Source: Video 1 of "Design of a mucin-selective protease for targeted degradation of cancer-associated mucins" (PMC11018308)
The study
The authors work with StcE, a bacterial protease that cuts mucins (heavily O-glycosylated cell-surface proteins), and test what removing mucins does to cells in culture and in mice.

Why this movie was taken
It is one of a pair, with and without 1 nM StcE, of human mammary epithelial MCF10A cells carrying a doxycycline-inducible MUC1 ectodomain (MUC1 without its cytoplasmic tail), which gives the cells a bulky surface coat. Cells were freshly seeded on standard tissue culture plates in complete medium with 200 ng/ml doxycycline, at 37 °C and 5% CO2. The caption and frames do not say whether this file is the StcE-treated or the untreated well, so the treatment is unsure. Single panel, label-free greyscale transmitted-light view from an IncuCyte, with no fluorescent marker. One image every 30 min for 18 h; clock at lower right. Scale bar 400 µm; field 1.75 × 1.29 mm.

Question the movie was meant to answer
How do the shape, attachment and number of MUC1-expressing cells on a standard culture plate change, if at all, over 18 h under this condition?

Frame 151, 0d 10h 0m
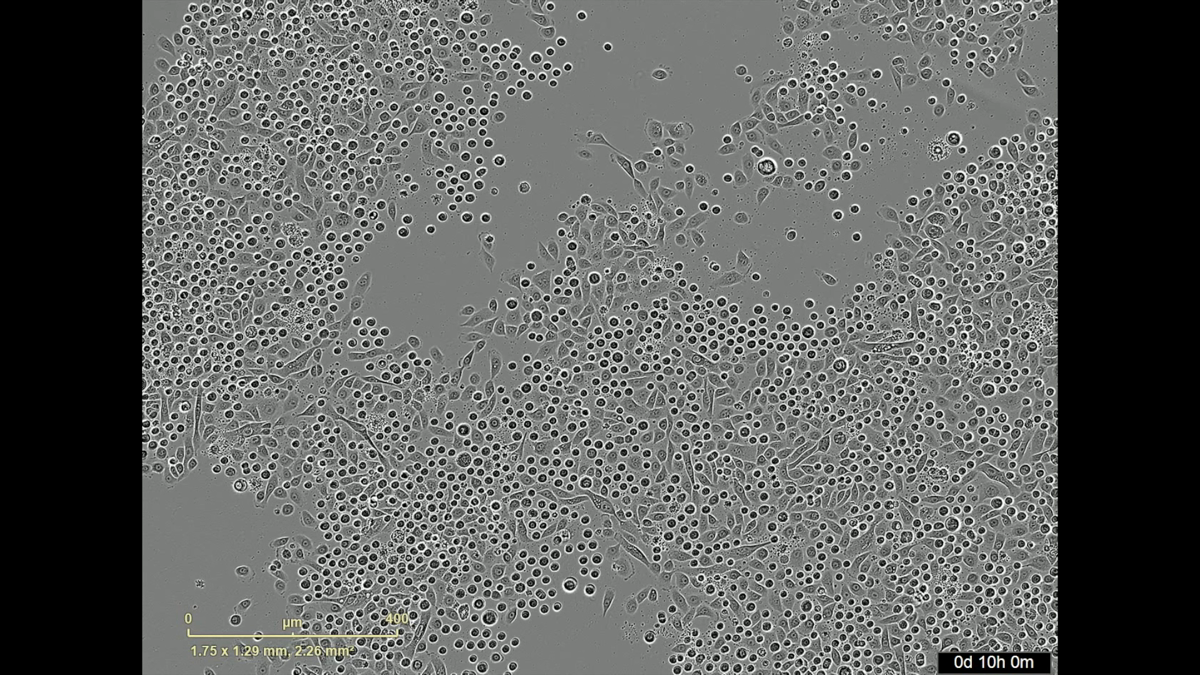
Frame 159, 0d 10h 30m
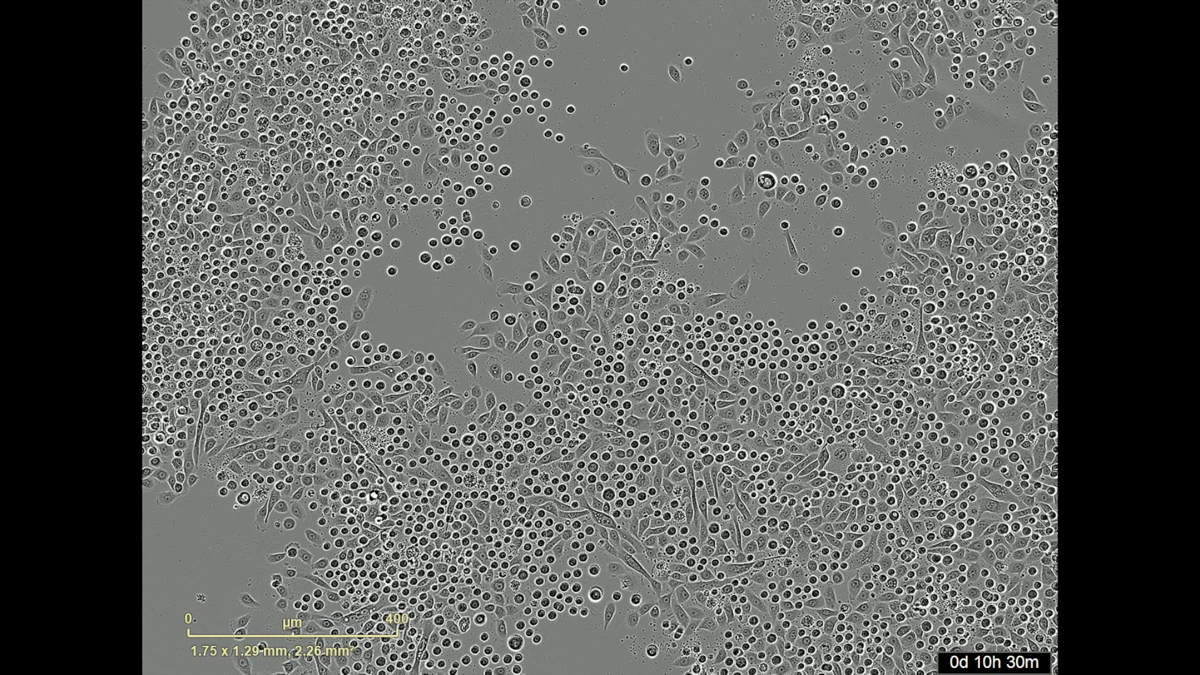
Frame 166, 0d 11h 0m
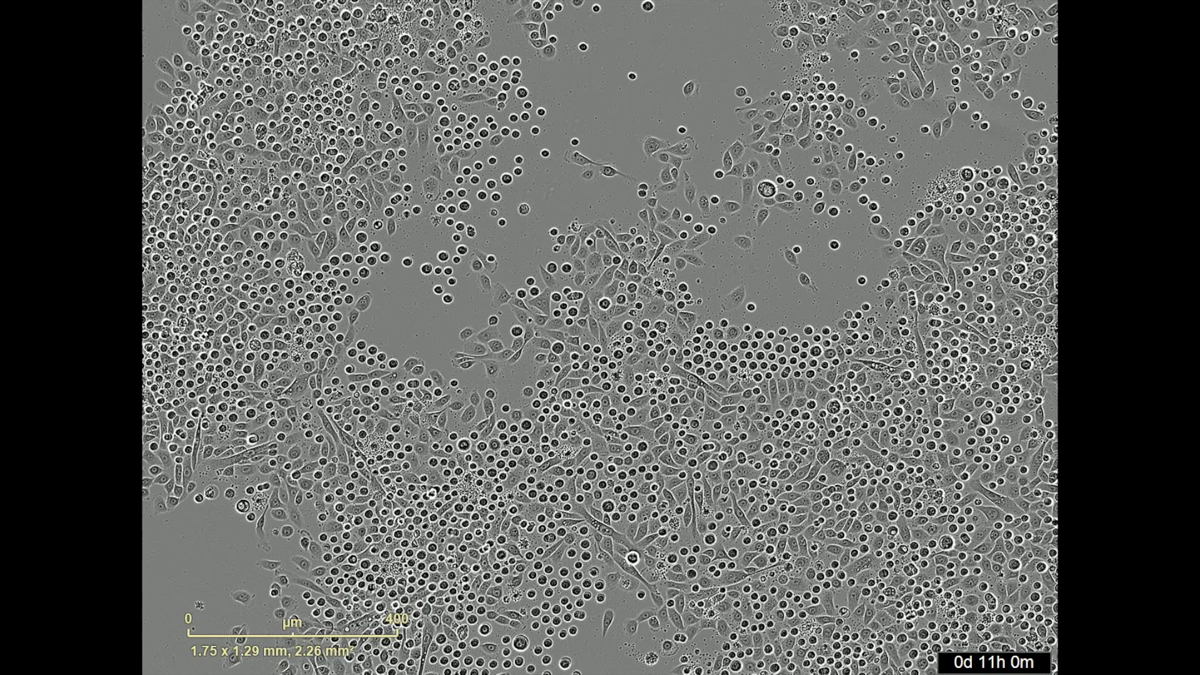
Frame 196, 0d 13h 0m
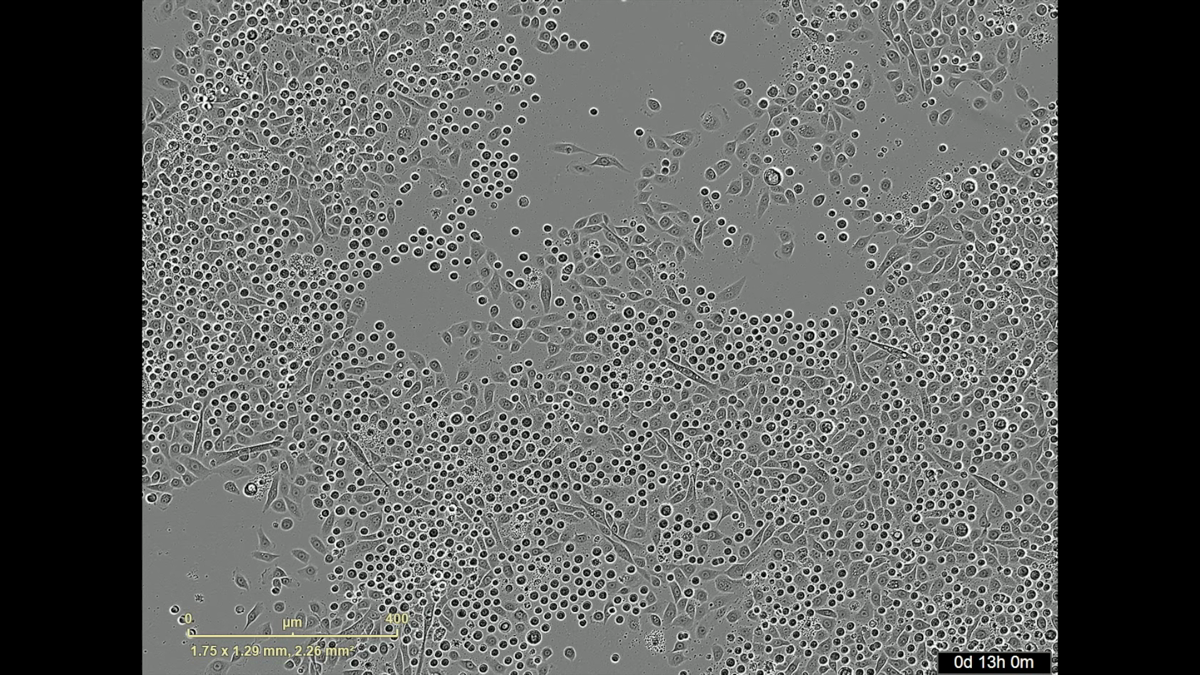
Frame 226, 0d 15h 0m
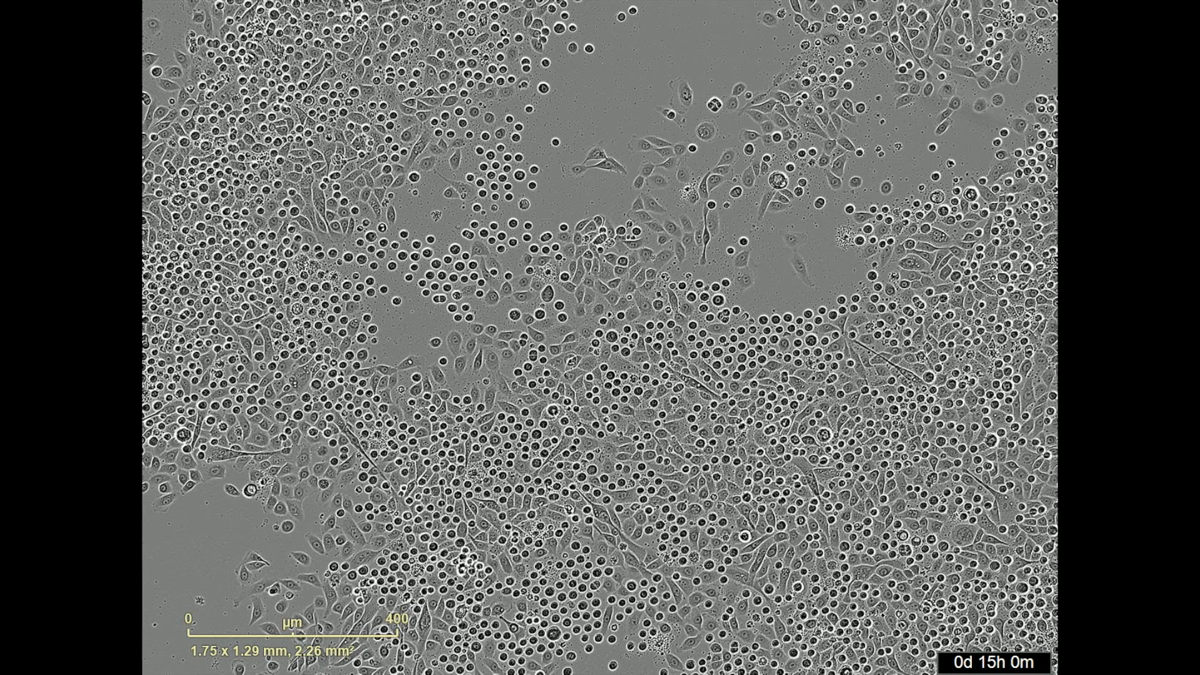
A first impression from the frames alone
Attachment stops rather than continuing slowly: the round pool plateaus near 9.5 h and then creeps up. Seen: by the notes' counts, spheres fall from about 2,600 to about 1,150 at 9.5–12.5 h, then reach about 1,300 at 18 h. A uniform coat that only slows adhesion would predict a continuing decline. Inference: either there are two kinds of cell (thin and thick coats), or adhesion races against coat build-up under doxycycline and regrowth after detachment, so the window for gripping closes. Late spreaders could also be balanced by cells letting go. Coat build-up alone is unlikely, because the companion well already differs by 1.5 h. Drift into the field and spheres hidden over flat cells limit the count.

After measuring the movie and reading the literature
Loose mucin-coated cells stop declining after nine hours
In one dish of cells wearing a thick sugar-protein coat, the number of loose round cells roughly halves in about nine hours and then holds steady or rises slightly, while a few percent of them look as if they are dividing without having spread on the dish.

Human breast epithelial cells with a bulky MUC1 coat were seeded on ordinary plastic and watched for 18 h. The first reader saw loose round cells decline until about 9.5 h, then plateau and creep up, and read this as attachment stopping.

What the reading lacks comes first. There is one well and one field; video 2 is an exact copy. MUC1 was not imaged. Neither of two doublets followed was seen to finish dividing. Inflow is poorly bounded, because only 54% of spheres could be linked between images, against 24% by chance.

The counts are real. Two detectors, one at five settings, agree on about 2,900 round cells at the start, 1,300 near 9.5 h and 1,400 at 18 h. In a stage-corrected field the pool shrinks 7.4% per hour until a break near 9.3 h, is flat to 14 h, then rises 2.2% per hour. The counter follows the other well from 2,313 spheres to 4. The plateau is a sum: one tile empties from 155 to 11 while its neighbour fills from 183 to 284.

A flat number is not a halt. Waisted round bodies that look like dividing cells number 18-33 per frame after 9 h, about 2% of the pool, against about 1% at the start. The same detector finds only 3 in seven sampled frames of the settled well, so most are not ordinary attached mitoses, and 11 of 83 clearly sit over bare plastic. One round cell clearly flattens late, and another probably does. If doublets last 0.3-2.5 h and all yield loose daughters, births are 1-5% per hour and attachment still slows at least about three-fold. The reader's change of rate survives; a full stop does not.

Why it slows is untested. Open floor shrinks from 10% to 2.5%, yet many spheres over bare plastic stay round in both crops examined, which points to a cell property. The paper's flow plot shows a high-MUC1 cloud with a low tail, which suits depletion of weakly coated cells better than two clean classes. Drift may explain much of the late 10% rise.

The paper says MUC1 cells thrive in suspension and that StcE settles them, without counts. Coat-driven cycling with poor adhesion (PMC5739539) and late daughter separation in suspension (PMC3741384) are known. What remains is a time course in one well: modest, and worth a whole-well nuclear count with live MUC1 staining.

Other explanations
1. Net drift of spheres into the field. For: rafts move and tiles exchange cells. Against: linked crossings are balanced, with poor linking. Explains the plateau 10%; a main part of the late 10% rise 35%. 2. Floor saturation. For: texture-free area falls from 10% at 9.5 h to 2.5% at 18 h, though debris also lowers it. Against: many spheres over bare plastic stay round in both crops inspected. As a substantial contributor 35%. 3. Coat build-up under continued doxycycline. Methods do not state pre-induction for the videos. Video_3 differs by 1-1.5 h, so a working coat existed at the start; late strengthening untested; 20%. 4. Two discrete cell kinds. For: sharp break. Against: the paper's MUC1 plot shows one main cloud with a low tail; 15%. 5. Attached cells letting go: not measured; 10%. 6. Doublets that are stuck or fail to separate and so add no cells. For: 0 of 2 resolved; doublet B vanished between 13.5 and 14.0 h when a single large sphere appeared close by, identity unknown; 35%. 7. Counting error from stacking: two detectors and five settings agree; 10%. The rivals overlap and need not sum to 100%.

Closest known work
Nearest: PMC5739539 (Woods 2017, passages opened): bulky coats, including tailless MUC1, favour cell-cycle progression where adhesion is poor. Same biology; no seeding time course and no loose cells dividing on adhesive plastic in the passages read. PMC11018308 (source, opened): suspended state and StcE settling stated, not counted. PMC3741384 (passages opened): suspended cells reach cytokinesis but separate late, giving elongated or lobed pairs; same look as the doublets, no mucin. PMC8857652 (opened): single-cell adhesion of HeLa is broadly lognormal, with subpopulations after glycocalyx digestion. PMC7773743 and PMC8124513 (abstracts only): coat affects adhesion kinetics; floating and adherent cells coexist. Left as new: the timing (break near 9.3 h) and size of the plateau, and dividing-looking bodies in the loose pool, in one well.

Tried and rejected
Splitting the pool into gains and losses by linking spheres: 54% linked against 24% by chance. Automatic flat-cell counts: low recall, and falling in video_3 as it becomes confluent. Automatic bare-surround score: near zero where bare floor is obvious. Nearest-neighbour doublet count: noisy. Following doublets to completed division: 0 of 2 resolved. Doublet life by position matching: 147 of 459 (32%) re-found after 0.5 h, 22% after 1 h, 11% after 2 h; drift and missed detections make it a lower limit. 'Attachment stops' taken literally: rejected by one clear and one probable late spreader.

